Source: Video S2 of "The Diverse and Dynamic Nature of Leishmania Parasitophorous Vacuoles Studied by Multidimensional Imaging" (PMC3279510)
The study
The authors use 3D time-lapse imaging of live mouse bone marrow-derived macrophages infected with amastigotes of Leishmania amazonensis or L. major, to study the parasitophorous vacuoles (PVs), the host compartments that house the parasites.

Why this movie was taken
It follows three large L. amazonensis PVs in one infected macrophage and shows how software measures them. Green is Lysotracker, a dye for acidic compartments, kept in the medium; the parasites are wild type and carry no label of their own. Lettered parts: A, Lysotracker signal; B, software recognition of the three PVs; C, computed surfaces, with diameter measured at a middle plane; D, computed surfaces coloured by volume, cyan smaller to magenta larger. The parts appear to play one after another, about 118 frames each, with the clock restarting each time (inferred from frame count and labels). Clock is d:hh:mm from start of acquisition, 2 h after infection, ending at 1d05:15; frames seem to be 15 min apart (inferred). Scale bar 10 µm.

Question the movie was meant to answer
Do the volume and diameter of each PV change over time, and do the three PVs behave alike?

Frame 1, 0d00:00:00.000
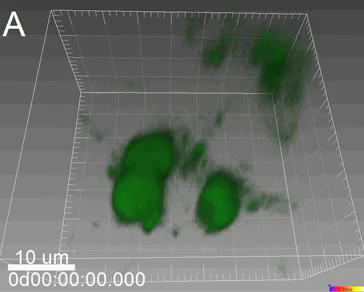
A macrophage is housing Leishmania amazonensis amastigotes in parasitophorous vacuoles (PVs), compartments built from its own endocytic and lysosomal membrane. In other work, PVs of this species fuse readily with late endosomes, lysosomes and one another, becoming spacious and often holding many parasites, whereas L. major stays in small, tight vacuoles. Host proton pumps acidify the lumen, and Lysotracker, a weak base, becomes protonated and trapped there, so its signal reports acidic volume. Neither the unlabelled parasites nor the macrophage's outline can be made out.

Only 2 h after infection, the host has already built large acidic PVs: two press together, with a slight waist between them, and a third lies apart, each several micrometres across. The waist suggests two abutting compartments, though blur in this 3D rendering could hide the membranes or a connection between them. Smaller acidic bodies nearby are probably lysosomes and late endosomes, a possible membrane supply; one bulges from the paired PVs and may be docked, but a single frame cannot show fusion. The diffuse acidic signal farther off may belong to a neighbouring cell.

The experiment asks whether these PVs keep growing over the next 29 h, and whether vacuoles sharing one cytoplasm grow together or independently.

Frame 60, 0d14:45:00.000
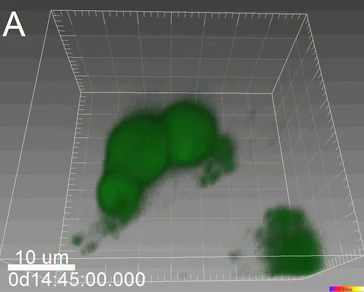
The macrophage gathers its three parasitophorous vacuoles (PVs) into a chain and enlarges them unequally. The isolated PV closes in on the pair by about 5 h and stays against it from about 6:15, probably carried by the cytoskeleton or by changes in host shape. Contact does not become visible coalescence: three lobes with clear waists persist for the next 8 h or so, although small membrane connections would escape this rendering.

The middle PV becomes the largest and still looks larger late in this period, while the formerly isolated one rounds up and widens mostly in the first 5 to 7 h. The third stays similar or becomes slightly smaller, so sharing a cytoplasm does not impose equal growth. Local fusion with host vesicles, or differing parasite loads, could explain this. Small acidic bodies cluster at the chain's ends, including beside the PV that grew least, so proximity alone does not show delivery.

All three retain Lysotracker, so their lumens remain acidic. The distant acidic patches fade by about 4 h; another acidic body lies at the field's far edge from about 3 to 10 h, and a third mass gathers at the near edge from about 8:30. These probably belong to moving neighbouring macrophages.

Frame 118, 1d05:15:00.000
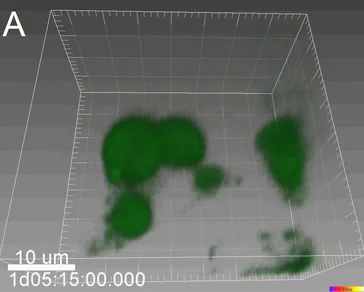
The macrophage now largely maintains its parasitophorous vacuoles (PVs) rather than expanding them: after the earlier growth, the middle and smallest keep nearly the same apparent widths, while the formerly isolated one looks modestly smaller late on, though a shift in depth or overlap could contribute. Membrane delivery is probably close to balanced by retrieval, and all three lumens still hold Lysotracker.

The smallest PV stays pressed to the middle one through 1d02:45. It then loosens in stages: it stands almost clear at 1d04:00, lies against the middle PV again from 1d04:15 to 1d04:45, and sits apart as a round vacuole by 1d05:15. This supports the view that the original waist marked two compartments, and shows that long contact need not lead to lasting fusion, although fission of a hidden connection is possible. Cytoskeletal pulling or a host shape change may have parted them.

The acidic bodies beside the formerly isolated PV gather into one compact body by about 17:00 to 18:00, by clustering or fusion. It comes clear of the PV by about 23:30 and persists outside it, so nearby acidic compartments are not necessarily absorbed. Another acidic mass entering from about 20:45 probably belongs to a neighbouring cell.

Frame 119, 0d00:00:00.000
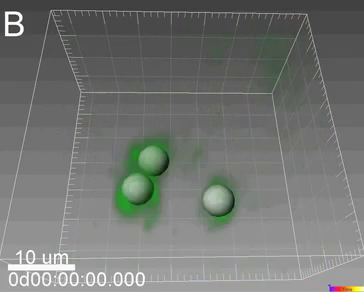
The macrophage has not shrunk or separated its parasitophorous vacuoles (PVs): the recording has returned to its start, 2 h after infection, now with software recognition, so this is the same young infection seen before. The host's acidic system already contains three recognised PVs, two in the touching pair and one apart. Assigning a separate sphere to each side of the waist fits the reading of two abutting compartments, as does their later parting, though recognition cannot prove that their lumens are unconnected.

Lysotracker extends well beyond the spheres, most clearly around the pair, and includes the small bulge and fainter bodies nearby. The early PVs may be irregular in shape, or adjoining lysosomes and late endosomes may add to the acidic signal. The three spheres are nearly equal, about 4.5 to 5 µm by the scale bar, but may be standard-sized position markers, so they do not show that the PVs began at equal volumes.

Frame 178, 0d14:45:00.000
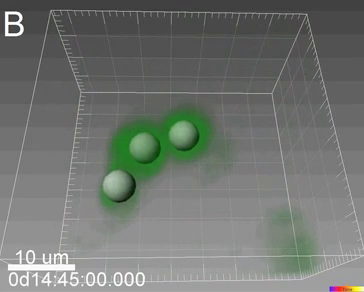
The macrophage keeps three distinct parasitophorous vacuoles (PVs) while repositioning and enlarging them unequally. Each PV keeps its own recognition sphere through this replay, which supports separate identities but does not exclude small membrane connections. Between 2:30 and 5:00 all three shift the same way, as expected if the host moves or changes shape, though field drift is possible. The isolated PV travels farther, so it also moves relative to the pair, perhaps by cytoskeletal transport.

The spheres stay nearly constant in size and are therefore probably position markers. The Lysotracker envelope is what expands, engulfing the middle and formerly isolated markers but only thinly surrounding the smallest PV. Local fusion with host endosomes or lysosomes could explain this difference.

The smallest PV's marker moves from about 5 µm to about 8 µm from the middle PV's by 10:00 and stays near that distance until 13:30, then returns to about 6.5 µm in a single 15 min step. Acidic signal bridges them throughout, so expansion of the middle PV may push it outward. The abrupt return looks more like a re-centred marker than a moving vacuole, so the swing is only approximate.

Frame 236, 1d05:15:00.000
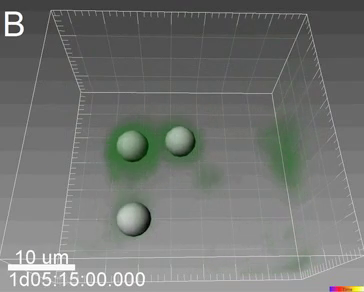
The macrophage's smallest parasitophorous vacuole (PV) does not leave the middle one at a steady pace. Its marker lies mostly 7.5 to 8.5 µm from the middle PV's between 17:15 and 22:00, returns to about 6 µm by 1d00:30, stays beyond about 8.5 µm for most of the time after 1d01:30, and reaches about 11 µm by 1d05:15, when only faint Lysotracker remains between them. Motors pulling in changing directions or host shape changes could drive this, but the markers jump 1 to 2 µm between nearby frames, so only the last outward move is secure. The formerly isolated PV stays beside the middle one, so one host cytoplasm can hold one pair together while another parts.

Lysotracker weakens gradually in all three PVs through this period: the middle and the formerly isolated one both end near half of their early brightness, and the smallest looks fainter still, though its marker covers much of it. Acidic masses of neighbouring cells are also dim. Bleaching or dye loss is probable; partial loss of acidity is possible. The PVs still hold dye, but steady acidity is not shown, and dimming may explain the formerly isolated PV's apparent shrinkage. The near-constant markers cannot settle that.

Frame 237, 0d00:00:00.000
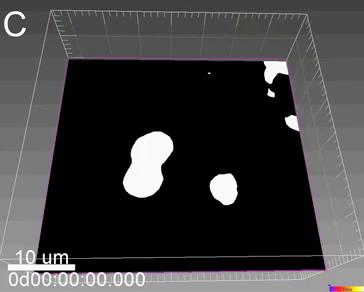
The recording is back at 2 h after infection, and the macrophage's parasitophorous vacuoles (PVs) are already unequal. In this thresholded middle-plane section, each lobe of the touching pair is about 6 µm across, while the isolated PV is only about 4 to 5 µm. The near-equal markers hid this difference. The PV I have called "smallest" therefore earns that name only later: it starts about level with its partner, so their divergence probably reflects later growth rather than a head start.

The paired PVs form one profile with a broad waist and no gap. Their lumens may communicate, or blurred Lysotracker may bridge thin abutting membranes; their later parting still favours two compartments.

The isolated PV is angular rather than round, perhaps because its membrane is still slack, fits closely around parasites, or has acidic vesicles against it. Its later rounding would fit filling by fusion and fluid uptake. Threshold and section depth affect all these widths. The acidic patches at the far edge probably belong to a neighbouring cell.

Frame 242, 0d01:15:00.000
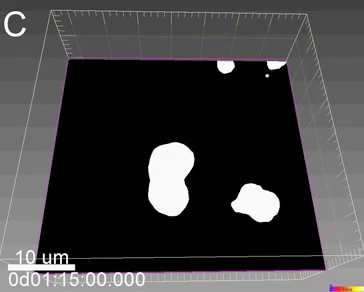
The formerly isolated parasitophorous vacuole (PV) gains acidic area quickly: its section widens from about 4 to nearly 6 µm in the first 15 min, holds that size, then becomes lobed and about 7 µm long by 1:15. Docking or fusion of host endosomes or lysosomes could add such a lobe, as could a neighbouring vesicle entering the plane. The first jump may be partly thresholding, since the pair also swells briefly and then returns, but only this PV keeps its gain. The early size gap noted at 0:00 was therefore short-lived and is weak evidence of a real starting difference.

Small acidic bodies, probably endosomes or lysosomes, appear between the PVs at 0:15 and 0:45 and vanish by the next frame; they may simply leave the plane.

The paired PVs stay joined at a waist whose width fluctuates. All three PVs shift about 4 to 5 µm in the same direction, so the isolated one has not yet approached; host movement or field drift could carry them.

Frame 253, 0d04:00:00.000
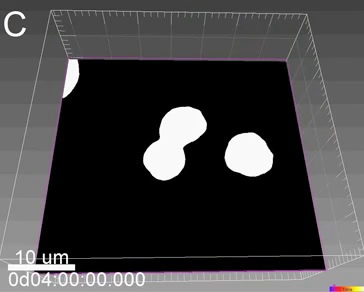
The macrophage enlarges the isolated parasitophorous vacuole (PV) while bringing it nearer to the pair. Its section widens unevenly from about 5 to 5.5 µm to between 6.5 and 7 µm by 4:00, so despite large swings between frames it keeps a net gain; fusion with host endosomes or lysosomes and fluid uptake could supply it. The middle PV shows little net gain until the very end, and its partner stays near 6 µm. All three sections are larger at 3:00 and smaller at 3:30, so focus or threshold probably drives the swings, but not the isolated PV's overall trend.

The paired PVs swing about their shared contact, one turning toward the isolated PV. Their waist varies between about 3 and 5 µm without lasting tightening. Two vacuoles pivoting on a contact fits this better than one merging vacuole, though a narrow lumenal connection is still possible. The gap to the isolated PV falls unevenly from about 6.5 to 4 µm, so the approach has begun, probably through cytoskeletal pulling or host shape change.

The isolated PV loses the lobe seen at 1:15, but bumps return at 2:15 and 3:00 and vanish again, which weakens a reading of lasting vesicle docking. A rounded acidic body entering at the far corner probably belongs to a neighbouring cell.

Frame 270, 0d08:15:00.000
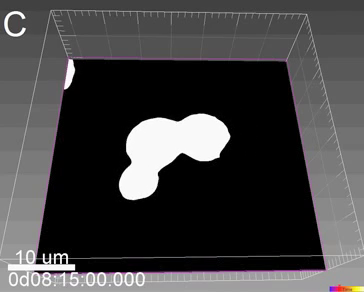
The macrophage brings its formerly isolated parasitophorous vacuole (PV) alongside the pair in a halting approach. The gap falls from about 4 µm to under 1 µm by 4:45, reopens to about 2 µm at 5:00, closes to a point at 5:15, stays near 1 µm through 6:00, and is bridged from 6:15 onward. Such bursts and reversals would suit motor-driven transport or changes in host shape, followed by docking; neither motors nor tethers are visible.

The junction then widens unevenly from about 3.5 to 5 µm by 8:15 without the two lobes rounding into one. Membranes pressed together, with Lysotracker blur hiding the gap, remain the simpler reading; slow or partial fusion is possible. In related live imaging, phagosomes stayed in contact with L. amazonensis PVs for hours before a fusion that took only minutes (PMC2998430), so contact alone says little.

The middle PV reaches about 8 µm and the newcomer about 7.5 µm, while the smallest stays at 5.5 to 6 µm. The middle PV was already enlarging before contact, so merging with the newcomer cannot explain all its growth; host vesicle fusion or fluid uptake probably contributes. The newcomer's small tail at 4:45 is gone by 5:30, so it is not evidence of delivery.

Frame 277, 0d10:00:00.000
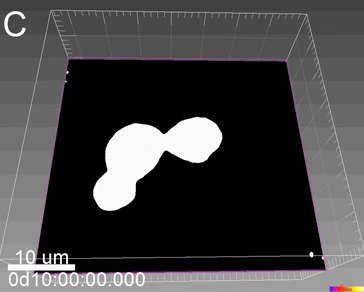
The macrophage is stretching its chain of parasitophorous vacuoles (PVs) rather than merging them. All three shift the same way until about 9:00, as expected if the host moves or the field drifts. After that the middle and smallest PVs keep going while the newcomer stalls and edges back, so the chain lengthens by about 3 µm. Opposing cytoskeletal pulls or host spreading could do this.

The junction with the newcomer stays about 5 µm wide through 9:45, then roughly halves by 10:00 while the lobes keep their size. Partial peeling of pressed membranes fits this better than fusion, which would usually widen the junction, though a narrow channel remains possible. The neighbour's acidic mass almost vanishes in the same frame, so a focus or threshold change may exaggerate the narrowing.

The junction with the smallest PV fluctuates without lasting change. That PV may widen slightly, but by little more than frame-to-frame variation, so growth is unproven.

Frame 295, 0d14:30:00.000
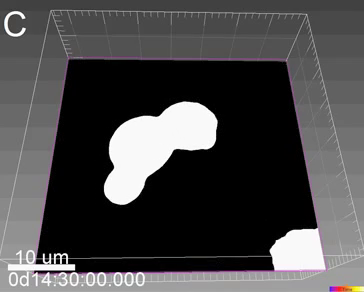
The macrophage packs its parasitophorous vacuoles (PVs) closer together again without visibly merging them, and its middle PV keeps growing. The newcomer's neck re-widens from about 2.5 to over 4 µm within one frame, by 10:15, then slowly to about 5.5 to 6 µm by 14:30, while its centre moves roughly 1 µm nearer the middle PV's. The narrowing at 10:00 was therefore at most a brief loosening. The far neighbour's acidic mass does not come back with the neck, so its disappearance was probably that cell leaving, not a focus dip shared by the whole field.

A widening junction would suit slow fusion, but both lobes and a clear notch on each side persist. Two compliant vacuoles pressed together by host contraction or cytoskeletal pulling, or by the middle PV's expansion, remains more likely.

The middle PV widens steadily from about 8.5 to over 9 µm and the newcomer from about 7.5 to 8 µm, while the smallest stays near 6 µm, so growth continues in two PVs and not in their neighbour. Fusion with host vesicles or fluid uptake could supply it. The newcomer becomes angular on its free side from about 12:15, perhaps because small acidic host bodies press against it, or parasites push on its membrane.

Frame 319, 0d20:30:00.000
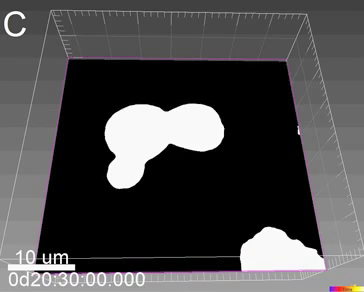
The macrophage repeatedly folds and re-opens its chain of parasitophorous vacuoles (PVs) without breaking or visibly merging it. The chain is at its most open around 14:30 to 16:00, though still clearly bent, and the angle between its arms closes from about 135 to 115 degrees by 17:15 to 17:30 as the newcomer and the smallest PV pivot around the middle one. It re-opens to about 130 degrees by 19:00 and folds again at 20:30. Cytoskeletal pulling or changes in host shape could drive the bending, and three separate vacuoles sliding on compliant contacts would allow it.

Both necks persist. The newcomer's fluctuates between about 4.5 and 7 µm with little overall trend, so the widening I described earlier has largely stopped, which weakens the slow-fusion reading. The smallest PV's contact lasts through the period when its marker lay far out, so that swing was not yet detachment.

Growth slows: the middle PV levels off near 9 to 9.5 µm, the newcomer stays near 8 µm and the smallest near 5.5 to 6 µm. The newcomer's angular free edge comes to a point around 18:30 and then rounds off, perhaps from passing pressure by parasites or host organelles. The neighbour's acidic mass extends farther into the field.

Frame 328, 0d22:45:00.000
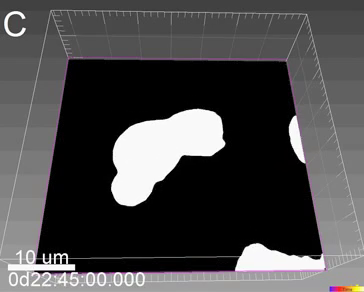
The macrophage shifts its middle and smallest parasitophorous vacuoles (PVs) by about 1.5 and 2.5 µm past the newcomer between 20:30 and 21:15, while the newcomer returns close to its starting place by 21:30. Field drift would carry all three, so local cytoskeletal pulling or a host shape change is more likely. The elbow stays tightly folded until about 21:45, then opens slightly, and the smallest PV swings outward again at 22:45.

Both junctions broaden unevenly, the newcomer's from about 5 to 6.5 µm, and its outer notch becomes shallow. Closer packing or early fusion could do this, but the widths rise and fall between frames, suggesting that threshold contributes. No PV shows sustained growth: the middle one stays near 9 to 9.5 µm.

The newcomer's free edge flattens, then carries a small knob at 22:45. The compact acidic body that lies beside this edge may be pressing or docking there, though parasites could also deform the membrane. The second neighbouring acidic mass appears at the edge of this section from 20:30 to 21:00.

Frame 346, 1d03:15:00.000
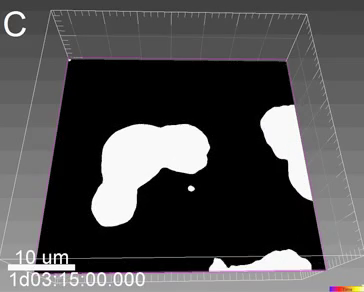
The macrophage draws its smallest parasitophorous vacuole (PV) away from the middle one: their centres separate from about 6 to a little over 7 µm, mostly after 1d01:45. Contact still holds at 1d03:15, and the neck fluctuates between about 5 and 6 µm without thinning steadily, so the vacuoles are being stretched apart while still broadly joined. Opposing cytoskeletal pulls or host spreading could do this. All three PVs shift the same way in the last 45 min, suggesting host movement or field drift.

The newcomer's junction holds at 6 to 7 µm, with both lobes still distinct, showing no progress toward fusion. A bead about 1 µm wide hangs from its free corner at 1d00:15, and similar bodies lie about 2 µm away at 1d02:15, 1d02:45 and 1d03:15. With only corners between, I cannot call this budding; the compact acidic body crossing threshold or plane is likelier.

The smallest PV widens from about 6 to 6.5 µm, but perspective may contribute. The neighbour's acidic mass, already at the edge, grows into a two-lobed profile from about 1d01:00.

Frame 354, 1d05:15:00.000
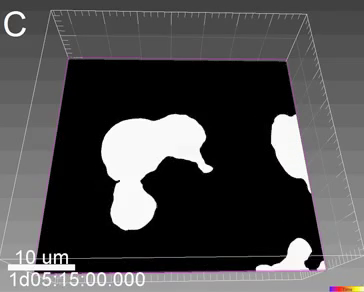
The macrophage stretches the contact between its smallest and middle parasitophorous vacuoles (PVs) without breaking it in this section. Their centres separate from about 7.5 to 9 µm, and the smallest pivots under the middle one in the last 15 min. The neck falls from about 5.5 to 3 µm by 1d04:00, recovers to about 5.5 µm at 1d04:15, then narrows again to about 3 µm at 1d05:15. The first dip was transient, but the second comes with the pivot and greater distance, as expected of pulled, peeling membranes. Acidic signal bridges them at the end, whether through a stretched connection, an intervening vesicle or Lysotracker blur, even though the two looked apart at these times in the full Lysotracker view; separation is therefore probable but not proven.

A bead lies just off the newcomer's pointed corner at 1d05:00, and a stalk about 2 to 3 µm long with a knob replaces it by 1d05:15. The compact acidic body lies just there, so vesicle contact or docking is plausible, as is a membrane tubule; threshold bridging could mimic either. The newcomer's junction stays at 5 to 6.5 µm, and no PV shows convincing growth.

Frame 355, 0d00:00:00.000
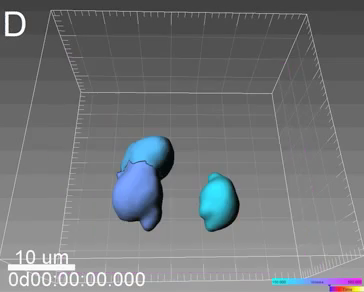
The macrophage's three parasitophorous vacuoles (PVs) already differ in computed volume at this replayed start, 2 h after infection. The volume code ranks the isolated PV smallest and the nearer PV of the touching pair largest, with its partner between them. The paired PVs were about level in section width, and the nearer one's volume includes the bulge suspected to be docked, so counting an adjoining vesicle may create much of its lead.

The isolated PV is knobby and elongated, nearly 9 µm by 6 µm in this view, so its 4 to 5 µm section missed much of it. Parasites pushing on a close-fitting membrane, or docked endosomes or lysosomes, could shape the knobs. The jagged seam between the paired PVs is probably a software split of continuous Lysotracker signal, so it supports neither separate lumens nor an exact division of volume.

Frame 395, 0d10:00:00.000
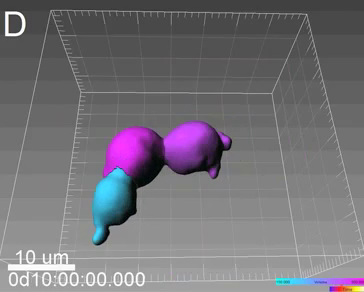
The macrophage's parasitophorous vacuoles (PVs) reverse their volume ranking. The isolated one starts smallest, matches the pair by about 1:15 and is clearly largest by 2:45, while still separate, so merging with another measured PV cannot explain its gain; fusion with host endosomes or lysosomes and fluid uptake probably do. It levels off around 6:00 to 7:30 and slips slightly after contact. The middle PV keeps rising, draws level by about 8:00 and leads from 8:15.

The initially largest PV loses its lead within the first hour, when the pair becomes equal, and is smallest from 4:00. That step is partly software: between 3:15 and 3:45 it is assigned a lobe across the waist, which passes to the middle PV at 4:00. The reassignment exaggerates the middle PV's jump, but not its later rise, and the smaller PV goes on losing volume slowly afterwards.

Stalks and knobs come and go on free sides, probably docked acidic vesicles or tubules, though surface thresholding may join neighbours. The smallest PV bears several at 8:15 without gaining volume, so apparent docking alone does not ensure growth.

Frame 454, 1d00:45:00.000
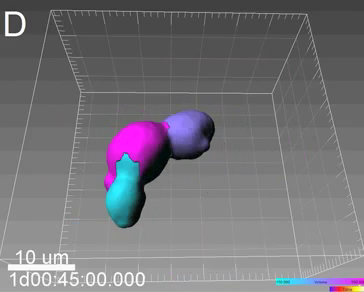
The macrophage's parasitophorous vacuoles (PVs) diverge further in volume. The newcomer recovers from its dip after contact, nears the middle PV by 12:30 and is level with it at about 15:00 to 16:45, then declines from about 17:00 to 17:30 to an intermediate volume by 1d00:45. The middle PV reaches the top of the scale by about 11:00 to 12:30, where its further growth is hidden, and the smallest falls to the bottom by about 17:00 to 20:00.

Knobs on the newcomer's free side merge into a branched cluster by 15:00, nearly separate by 22:15 and are gone by 1d00:45. These are probably the acidic bodies seen there earlier, so counting them inflates its peak. Its main body also narrows, but in section only from just over 8 µm to about 7.5 µm, so loss of the attached bodies and Lysotracker dimming under a fixed threshold probably account for much of the fall; membrane retrieval or fluid loss may explain the rest.

The smallest PV's stalks also vanish without volume gain, suggesting transient contacts rather than effective delivery. The shifting seams again reflect software division, as in a one-frame exchange of volume at 18:00.

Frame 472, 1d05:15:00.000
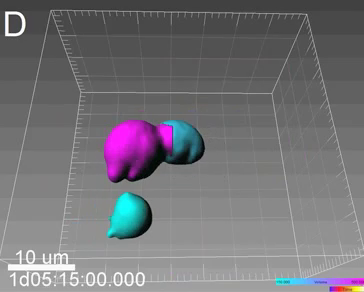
The macrophage pulls its smallest parasitophorous vacuole (PV) free of the middle one in repeated steps. Their broad contact narrows by 1d03:00 and becomes a stalk by 1d03:45; the surfaces part at 1d04:00, rejoin at 1d04:15, thin to a stalk through 1d04:45, and are apart again at 1d05:00 and 1d05:15. They end about 1.5 to 2 µm apart, with two blunt fingers on the middle PV facing the gap. Opposing cytoskeletal pulls could draw adherent membranes into such shapes, letting them touch again before they release. Because the section still shows signal bridging them at this time, a dim connection below the surface cutoff remains possible.

The newcomer's volume falls steadily through the whole interval to near the bottom of the scale; its final drop is exaggerated because its junction lobe is assigned to the middle PV. Lysotracker dimming, membrane retrieval or fluid loss could explain the decline. The middle PV dips, then returns to the top of the scale, helped by that lobe. The smallest stays at the bottom, so three PVs sharing one cytoplasm follow different volume courses.

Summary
The macrophage builds parasitophorous vacuoles (PVs) from endocytic and lysosomal membrane and houses the parasites in acidic lumens that trap Lysotracker. At 0:00, 2 h after infection, two PVs touch and a third lies apart. The isolated PV gains volume over the first 6 h while still separate, probably by fusing with host endosomes or lysosomes and taking up fluid. It approaches haltingly, almost touching by 4:45, and stays joined to the middle PV's profile from 6:15.

The three then form a chain that stretches, repeatedly folds and re-opens, and never visibly rounds into one vacuole. The middle PV leads in volume from 8:15 and keeps widening until about 15 h. The initially largest becomes smallest by 4:00, and the newcomer declines from about 17:30. The smallest PV's surface first parts from the middle one at 1d04:00, rejoins, and by 1d05:15 stands about 1.5 to 2 µm away, although the section still shows signal between them. Lysotracker dims gradually in all three, so constant acidity is not shown; bleaching is probable. Cytoskeletal pulling or host shape changes probably drive the movements.

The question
Volume and diameter both change, and the PVs do not behave alike. The movie shows this clearly in direction but only partly in amount. In C, the middle PV widens from about 6 to 8 µm by 8:15 and on to about 9 to 9.5 µm by 15 h, then holds. The isolated one goes from about 4 to 7.5 µm by 6:15, peaks just over 8 µm at about 16:30 to 18:15, and ends near 7.5 µm; the third stays at 5.5 to 6.5 µm. In D, the isolated PV rises from smallest at 0:00 to clearly largest by 2:45, then declines from about 17:30. The middle PV reaches the top of the scale by about 11:00 to 12:30, and the third falls to the bottom by about 17:00 to 20:00. Software seams, attached vesicles, thresholding, dye dimming and scale saturation limit precision, and this is one cell.

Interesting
1. PVs stay in contact for many hours without visible coalescence, and one pair nearly or fully parts by 1d05:15. In another recording from the same study, two touching PVs became one body within about 15 min and then rounded up; nothing like that happens here. Fusion may therefore be restricted after docking, in line with reports of contact lasting hours before fusion (PMC2998430). Moderately sure, since blur hides membranes and small channels. Test: membrane-labelled PVs, correlative electron microscopy, and photobleaching of a fluid marker in one lumen.

2. Knobs and stalks appear on PVs and vanish without lasting volume gain, as on the smallest PV at 8:15. They may be transient dockings or tubules that retrieve membrane. Low confidence, because thresholding can join neighbouring bodies. Test: fast imaging of LAMP1 and preloaded dextran.

3. The newcomer's computed volume falls from the top of the scale to near its bottom, while its section narrows only from just over 8 to about 7.5 µm. The middle PV loses about half its Lysotracker brightness too (B), yet stays at the top of the scale. Shed vesicles and dimming may explain much of the newcomer's fall, but PVs in one cytoplasm may also balance membrane separately. Low confidence. Test: ratiometric pH imaging with a separate membrane marker and labelled parasites to count load.

